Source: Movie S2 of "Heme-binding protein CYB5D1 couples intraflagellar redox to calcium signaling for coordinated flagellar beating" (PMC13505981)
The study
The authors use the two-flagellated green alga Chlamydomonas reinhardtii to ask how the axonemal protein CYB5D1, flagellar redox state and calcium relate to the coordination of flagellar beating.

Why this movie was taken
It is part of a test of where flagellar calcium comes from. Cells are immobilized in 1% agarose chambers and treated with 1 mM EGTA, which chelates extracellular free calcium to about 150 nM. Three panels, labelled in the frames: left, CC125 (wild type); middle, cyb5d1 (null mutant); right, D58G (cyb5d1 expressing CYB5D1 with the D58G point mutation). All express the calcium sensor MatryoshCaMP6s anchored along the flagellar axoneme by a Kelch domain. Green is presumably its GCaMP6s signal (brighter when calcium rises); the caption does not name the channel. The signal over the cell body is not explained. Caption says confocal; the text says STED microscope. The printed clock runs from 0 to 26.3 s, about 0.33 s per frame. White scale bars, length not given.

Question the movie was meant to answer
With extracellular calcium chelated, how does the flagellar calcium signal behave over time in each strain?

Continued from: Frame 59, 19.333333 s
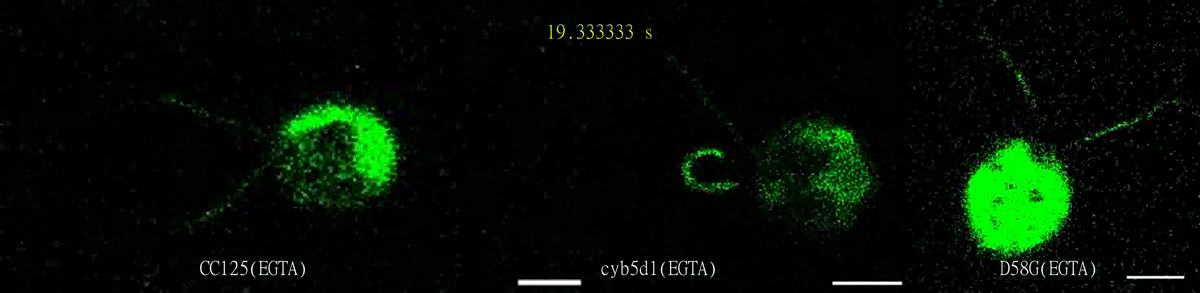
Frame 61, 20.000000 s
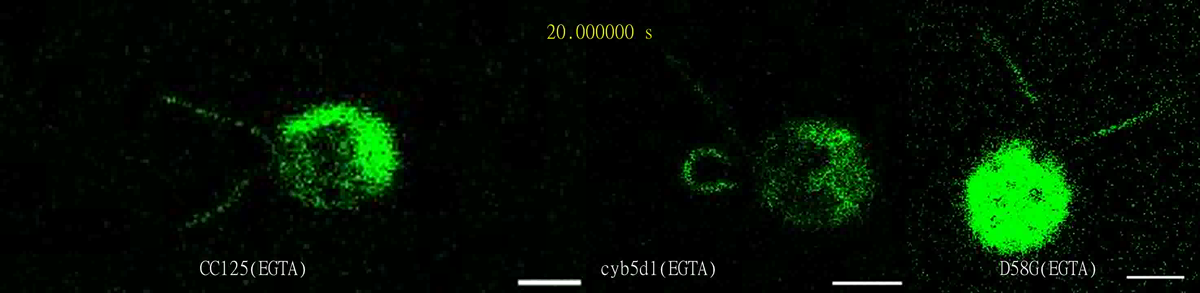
In cyb5d1, the hooked flagellum comes down from its fifth rise without its straight partner firing. Summed along the loop, its sensor signal has fallen by about a fifth at 20.0 s while the loop holds its place, again the gradual fall expected as GCaMP6s releases calcium. The straight flagellum stays a faint, broken line, so if this is calcium, the latest rise has so far remained confined to one axoneme. The body spot, weakening as the hook lit, is gone by 19.67 s and remains an unconvincing trigger.

The wild-type pair strengthens modestly, most clearly in one flagellum at 19.67 s and in both by 20.0 s, with little change in posture or in the body crescent. This could be a small shared calcium increase, but it is at the edge of the pair's ordinary frame-to-frame scatter, and flicker or focus could explain it. D58G flagella only flicker.

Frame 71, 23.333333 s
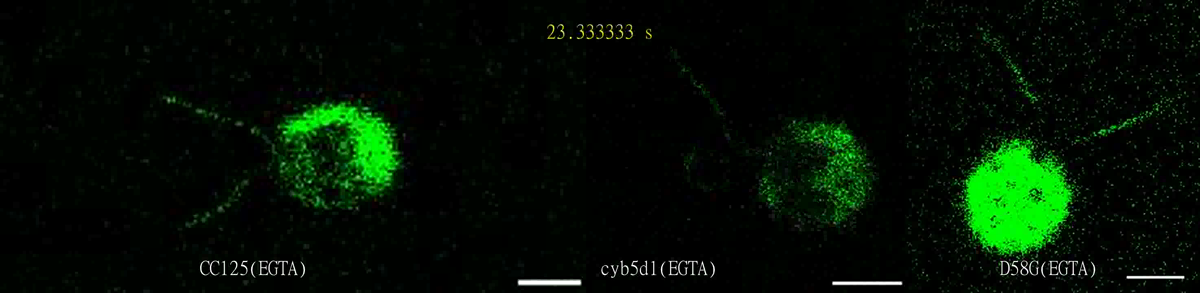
In cyb5d1, the straight flagellum fires a third time while the hook is still fading. Sensor signal fills its whole shaft by 20.67 s, about 1.3 s after the hook lit, then falls to a broken trace by 23.33 s, consistent with GCaMP6s slowly releasing calcium. If this is calcium, its supply survives EGTA here too, with residual entry possible. This third hook-first pairing follows two hook rises that the partner did not answer, so any coupling is loose.

This time the cell also moves. The body is smeared into stripes at 20.67 s, and the flagellum looks zigzag at 21.0 s before straightening again. Scanning a jerking cell probably exaggerates both shapes, but a brief flagellar twitch could cause the jerk. The hook drops to about a third of its signal in the same frame, faster than its earlier decays, so the jerk probably moved part of it out of the optical section. From about 22.7 s, as its signal runs down, the straight flagellum starts to bend near its base, so this bend does not begin with a calcium rise.

The wild-type and D58G panels repeat their 20.0 s image unchanged, so the small wild-type gain cannot be followed.

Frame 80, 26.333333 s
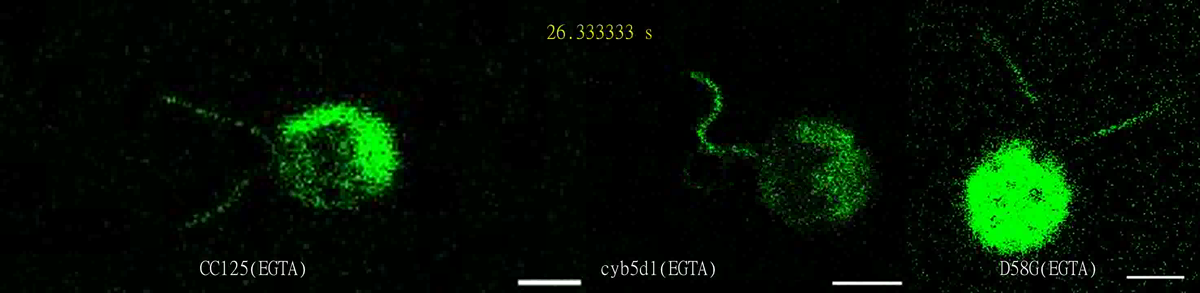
In cyb5d1, both axonemes now fire almost together, then the straight one fires again alone. The inner half of the straight flagellum and one arm of the hook light at 23.67 s, both are bright along their visible lengths by 24.0 s, and they fade together to 25.67 s. By 26.0 s the straight flagellum is bright again while the hook keeps dimming. If this is calcium, a shared trigger can reach both flagella, but each can also rise independently, so coupling is loose. Repeated rises to the end under EGTA fit a replenished internal supply, with residual entry still possible.

The formerly straight flagellum also bends on, from the slight curve near its base at 23.33 s to an S by the end. The curve deepens at almost every step, through the joint rise, through the decay that follows, and changes little after the second rise. Its bending therefore does not track the sensor signal. Slow mechanical yielding in the agarose, or a bend that itself promotes calcium rises, is as plausible as calcium acting on dynein. The body is not smeared, so the shape is probably real.

The wild-type and D58G panels are still held images, so this late interval offers no strain comparison.

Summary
In Chlamydomonas, calcium near the axonemal dyneins tunes how the cis and trans flagella beat. In the cyb5d1 cell, sensor signal rises along single flagella within one to two frames, then fades with a half-time of about 0.4 to 0.8 s, as expected if calcium rises quickly and leaves GCaMP6s slowly. The hooked flagellum lights at about 0.67, 8.33, 11.67, 15.33, 19.33 and 23.67 s. Its straight partner is lit at the start, decays over about 2 s and rises at about 2.67, 9.0, 20.67, 23.67 and 26.0 s. The two sometimes rise in close succession, once almost together at 23.67 s, and sometimes alone. Both are quiet from about 5 to 8 s. Partial onsets always light the same side of the image first, which is the inner half of the straight flagellum but the probably outer arm of the hook, so they look like scan timing rather than travelling waves. The cell jerks near 21 s, and the straight flagellum bends slowly into an S from about 22.7 s. Wild-type and D58G flagella carry weak, flickering signal without clear transients; from 20.0 s their panels are held images.

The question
The movie answers partly. With outside calcium chelated, the cyb5d1 flagella show repeated, asynchronous transients, seven in the first 20 s, while the wild-type and D58G pairs stay weak and roughly steady. The paper's untreated recording (Movie S1) shows a different cyb5d1 cell with seven similar transients in 20 s, in one flagellum, so EGTA does not visibly abolish them. The untreated wild-type pair is also steady, so its quiet here need not be due to EGTA. Untreated D58G has one fluctuating flagellum that has no match here. In other Chlamydomonas cells, 1 mM EGTA did stop flagellar calcium fluctuations, which were attributed to entry from outside (PMC9891718). Transients that survive EGTA therefore fit supply from inside, but do not prove it: 150 nM outside is only somewhat below the 200–500 nM affinities reported for this sensor family (PMC5585204), and membrane potential can still drive entry. There is one cell per strain and no reference signal, and display settings probably differ. Focus shifts could mimic some changes, such as the hook's sudden dimming at 20.67 s, but repeated brightening with little movement makes them an unlikely explanation for all.

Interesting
1. The two cyb5d1 flagella fire separately: the hook's rises at 11.67 and 15.33 s go unanswered. Independent calcium rises in the two flagella of one cell are known from other work (PMC3555763, PMC9891718), so each may have its own trigger, with at most loose coupling through the body. I am moderately confident in the independence, less in its cause. Record both flagella in many cells with a calcium-insensitive reference and cis/trans identified.

2. After the quiet phase, the hook's gaps are about 3.3, 3.7, 4.0 and 4.3 s. They could reflect a refilling or recovery time that lengthens, but each step is one frame and so few intervals make this a weak inference. Longer recordings, with stronger chelation or blocked internal release, would test it.

3. The straight flagellum's bend starts while its signal is falling and deepens through the next rise and decay alike, although earlier rises came without visible bending. Bending may promote calcium rises, or agarose tension may act alone; calcium driving this bend looks less likely. Confidence is low. Fast imaging of shape and calcium together, with calcium uncaging, would establish which comes first.

